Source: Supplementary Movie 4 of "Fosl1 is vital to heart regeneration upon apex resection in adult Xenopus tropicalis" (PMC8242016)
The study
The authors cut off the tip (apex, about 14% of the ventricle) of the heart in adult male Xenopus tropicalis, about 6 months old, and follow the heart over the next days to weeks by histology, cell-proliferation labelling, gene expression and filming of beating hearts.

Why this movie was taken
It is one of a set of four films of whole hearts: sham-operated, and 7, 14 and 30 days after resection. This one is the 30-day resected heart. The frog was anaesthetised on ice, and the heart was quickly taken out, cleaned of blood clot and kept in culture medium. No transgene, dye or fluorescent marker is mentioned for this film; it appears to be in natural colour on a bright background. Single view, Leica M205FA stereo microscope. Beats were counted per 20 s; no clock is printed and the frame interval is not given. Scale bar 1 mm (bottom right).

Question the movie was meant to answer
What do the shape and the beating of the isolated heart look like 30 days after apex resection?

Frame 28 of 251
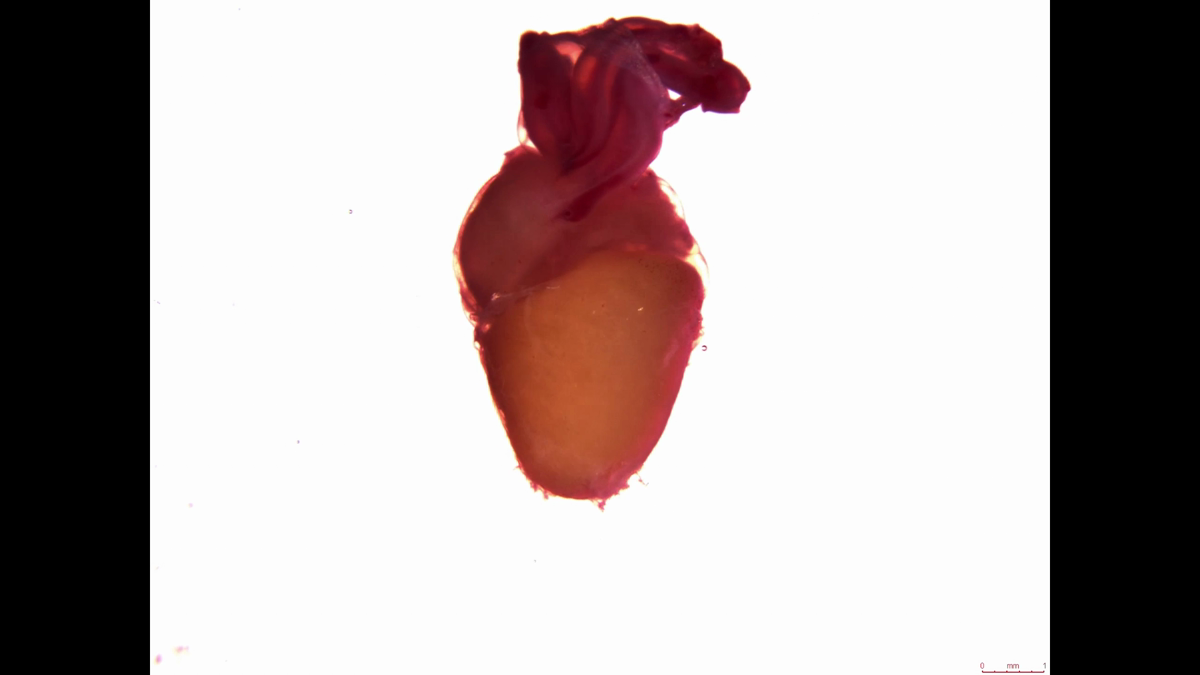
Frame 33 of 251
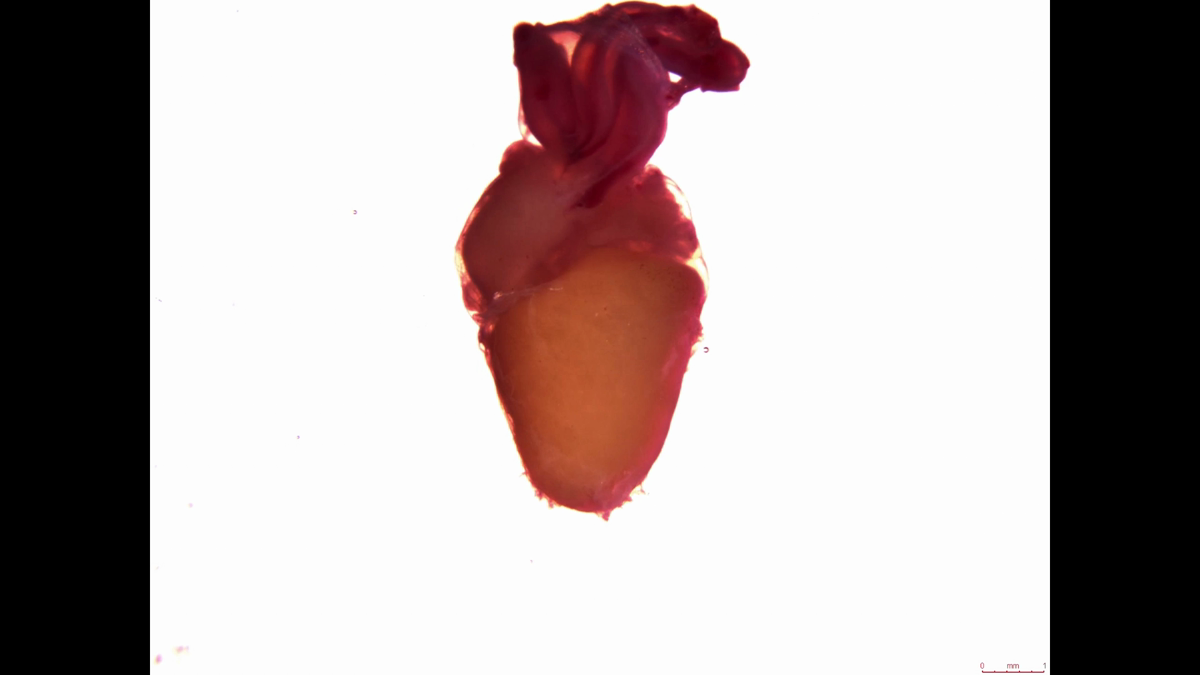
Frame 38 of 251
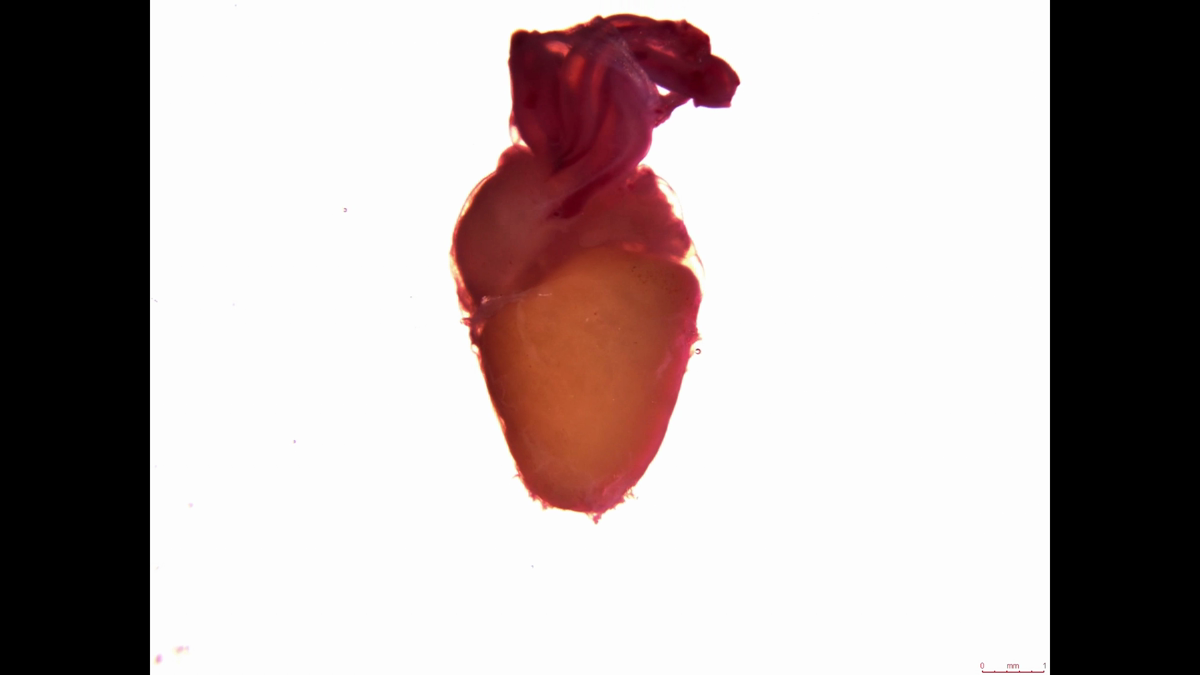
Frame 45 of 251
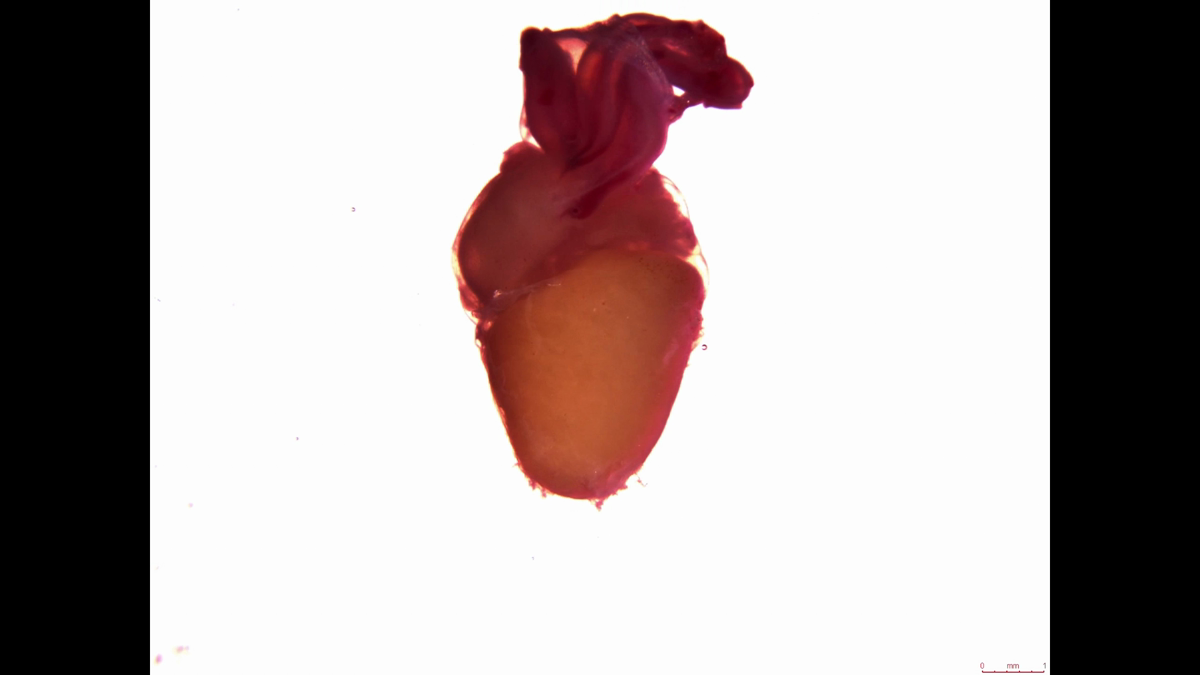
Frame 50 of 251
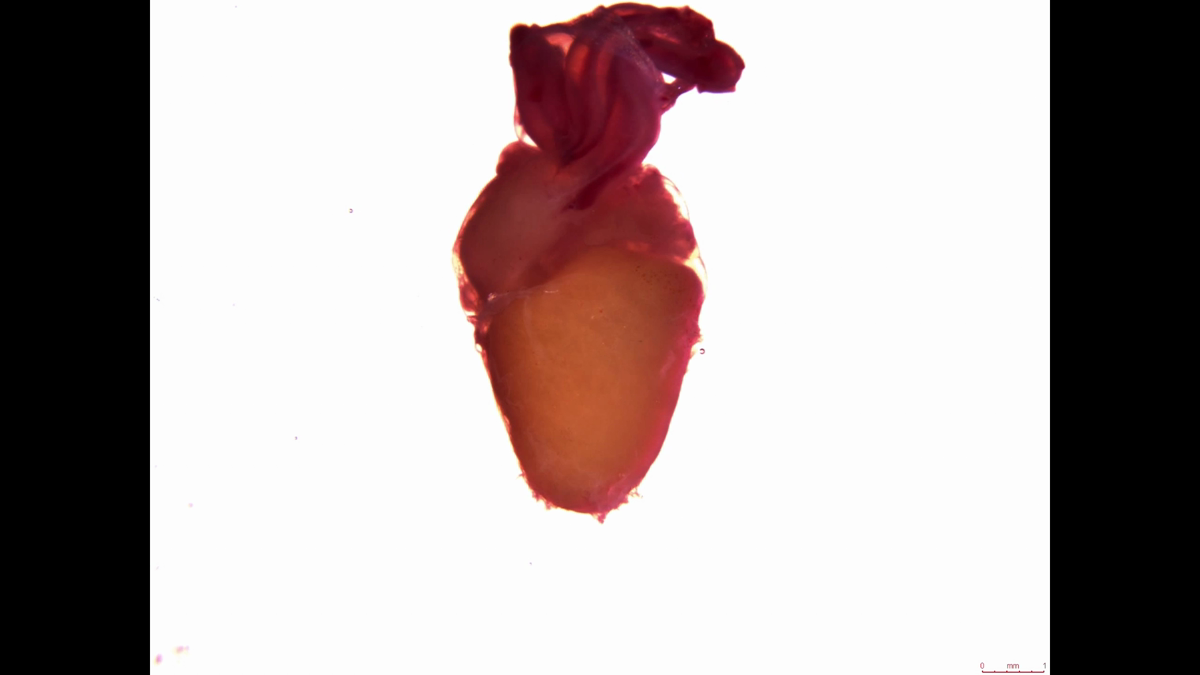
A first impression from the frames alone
Apical fifth follows the beat but shortens little or not at all. Per the summary measurements, surface marks from base to lower third draw together by about 3-5% at each contraction, while marks across the apical fifth barely do. The rounded tip rises with the rest and never bulges. This is the region that was cut 30 days earlier. Inference: the repaired tip may be stiffer, less excitable or scar-rich, and carried by the muscle above it. Non-bulging argues against a thin, weak wall but not against scar. Tilt, roll and foreshortening of a tapering tip could mimic the difference, so confidence in the cause is low.

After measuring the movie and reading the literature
Quiet heart tip not shown to be injury
In the film of a frog heart 30 days after its tip was cut off, the tip seems to shorten less than the upper heart at each beat, but the one filmed uncut heart shows the same top-to-tip difference when its tip is highest, so the film does not show that the regrown tip is stiff or weak.

What cannot be tested comes first. There is one camera view, one heart per stage, about six or seven images per beat and no histology or electrical record of the filmed heart. Whether the regrown tip is stiff, scarred or late is therefore untested. Only surface motion is seen.

The finding says that 30 days after apex resection the tip is carried by the beat but hardly shortens. Part of this is there. I tracked surface texture in five bands from base to tip, with a method that recovered an imposed 4% shortening and distinguished a tip that did not shorten. From tip lowest to tip highest the bands changed by -1.9, -1.2, -3.5, +2.9 and +3.0%; the apex shortened less than the upper three bands in 15 of 15 beats. The change begins above the apical fifth, in band 4. But the tip is not still: its apparent length swings nearly 10% per beat, more than any other band, and pairs of landmarks on it disagree.

The single sham heart, never cut, does the same at matched tip position: -5.3, -0.4, +1.1, +2.4 and +9.2%, with the apex less shortened in 14 of 14 beats. The 14-day heart shows the upper part of this pattern, but its tip could not be tracked; the 7-day film was unusable. In both the sham and the 30-day heart, surface marks slide sideways against the outline by about 3-6% of half-width per beat, as roll would produce, although uneven contraction could too.

Some measurements go against me. Timed by the atria instead, the sham apex shortens 10.6% while the 30-day apex lengthens 7.7%. Timed by ventricular outline, the sham apex is -8.2% or +4.5% depending on the landmarks. The tip is high when the ventricle is largest in sham but smallest in the 30-day heart, so equal tip position may not be equal cardiac phase.

I conclude (about 65%) that the low apical shortening is mainly geometry in a single view, perhaps with a normal regional difference. A stiff repaired tip keeps about 12%: the sham removes its support without refuting it. Against scar, sections of other 30-day hearts show little collagen and muscle throughout the apex; in its favour, 4 of 15 hearts were incompletely regenerated.

The paper measures no regional motion; its 'normal systolic function' rests on inspection and beat rate. The nearest known result is the cryoinjured zebrafish, where wall motion stays impaired while pumping recovers. Nothing secure is added here. Two-view strain tracking with electrically marked phase would decide.

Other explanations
1) Stiff, scarred or less excitable repaired tip carried by muscle above (about 12%). FOR: lower 40% does not shorten, 15 of 15 beats; opposite sign to sham under atrial timing; blunt, tagged apex; 4 of 15 hearts incompletely regenerated at 30 days. AGAINST: same pattern in sham at matched tip position, 14 of 14 beats; zone extends above the apical fifth; tip has the largest cyclic strain; sections of other 30-day hearts show little fibrosis and muscle filling the apex. 2) Normal base-to-apex difference or apical timing lag without injury effect (about 20%). FOR: sham; 14-day bands 1-4, -8.0, -9.8, -2.0, -0.4% at frame 10; the 30-day tip is most shortened at frame 40, before the middle. AGAINST: six to seven distinct images per beat; geometry gives the same. 3) Tracking noise (about 3%): unlikely for bands 1-4 (sd near 1%), but apical values depend on patch and landmark choice.

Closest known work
Nearest: PMC4274112 (opened), adult zebrafish after cryoinjury: global pumping recovers while segmental wall motion stays impaired at 30-60 days. Same: possible local deficit under normal global beating. Differs: species, injury, in-vivo echocardiography, groups with sham. Nothing secure is left as new here. Others: PMC9926761 (opened), X. tropicalis echocardiography; apex slightly lower in tissue density at 30 days, no regional strain in passages read. PMC5727962 (opened), X. tropicalis apex resection, nearly scar-free about 30 days, a third with adhesions; no contraction measurement in passages read. PMC5344503 (opened), X. laevis, lasting fibrosis; lower contractility near the injury suggested, not measured in passages read. PMC13327319 (opened), gecko apex cryoinjury, no electrical signal at 7-14 days, recovered by 21-28. PMC4390243 (search result only).

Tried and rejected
Dense optical flow: noisy at the texture-poor apex; replaced by validated patch tracking. First tracking script returned nothing. First AV-line placement in the 30-day movie lay partly off the heart; replaced in a check and varied in a check. Reading the tip rise as filling in both hearts withdrawn for the 30-day heart after a check. Atrial and outline timing give conflicting apical signs and were not used as the sole basis. Outline widths from the tip not used as volume. 7-day movie: no usable strain.

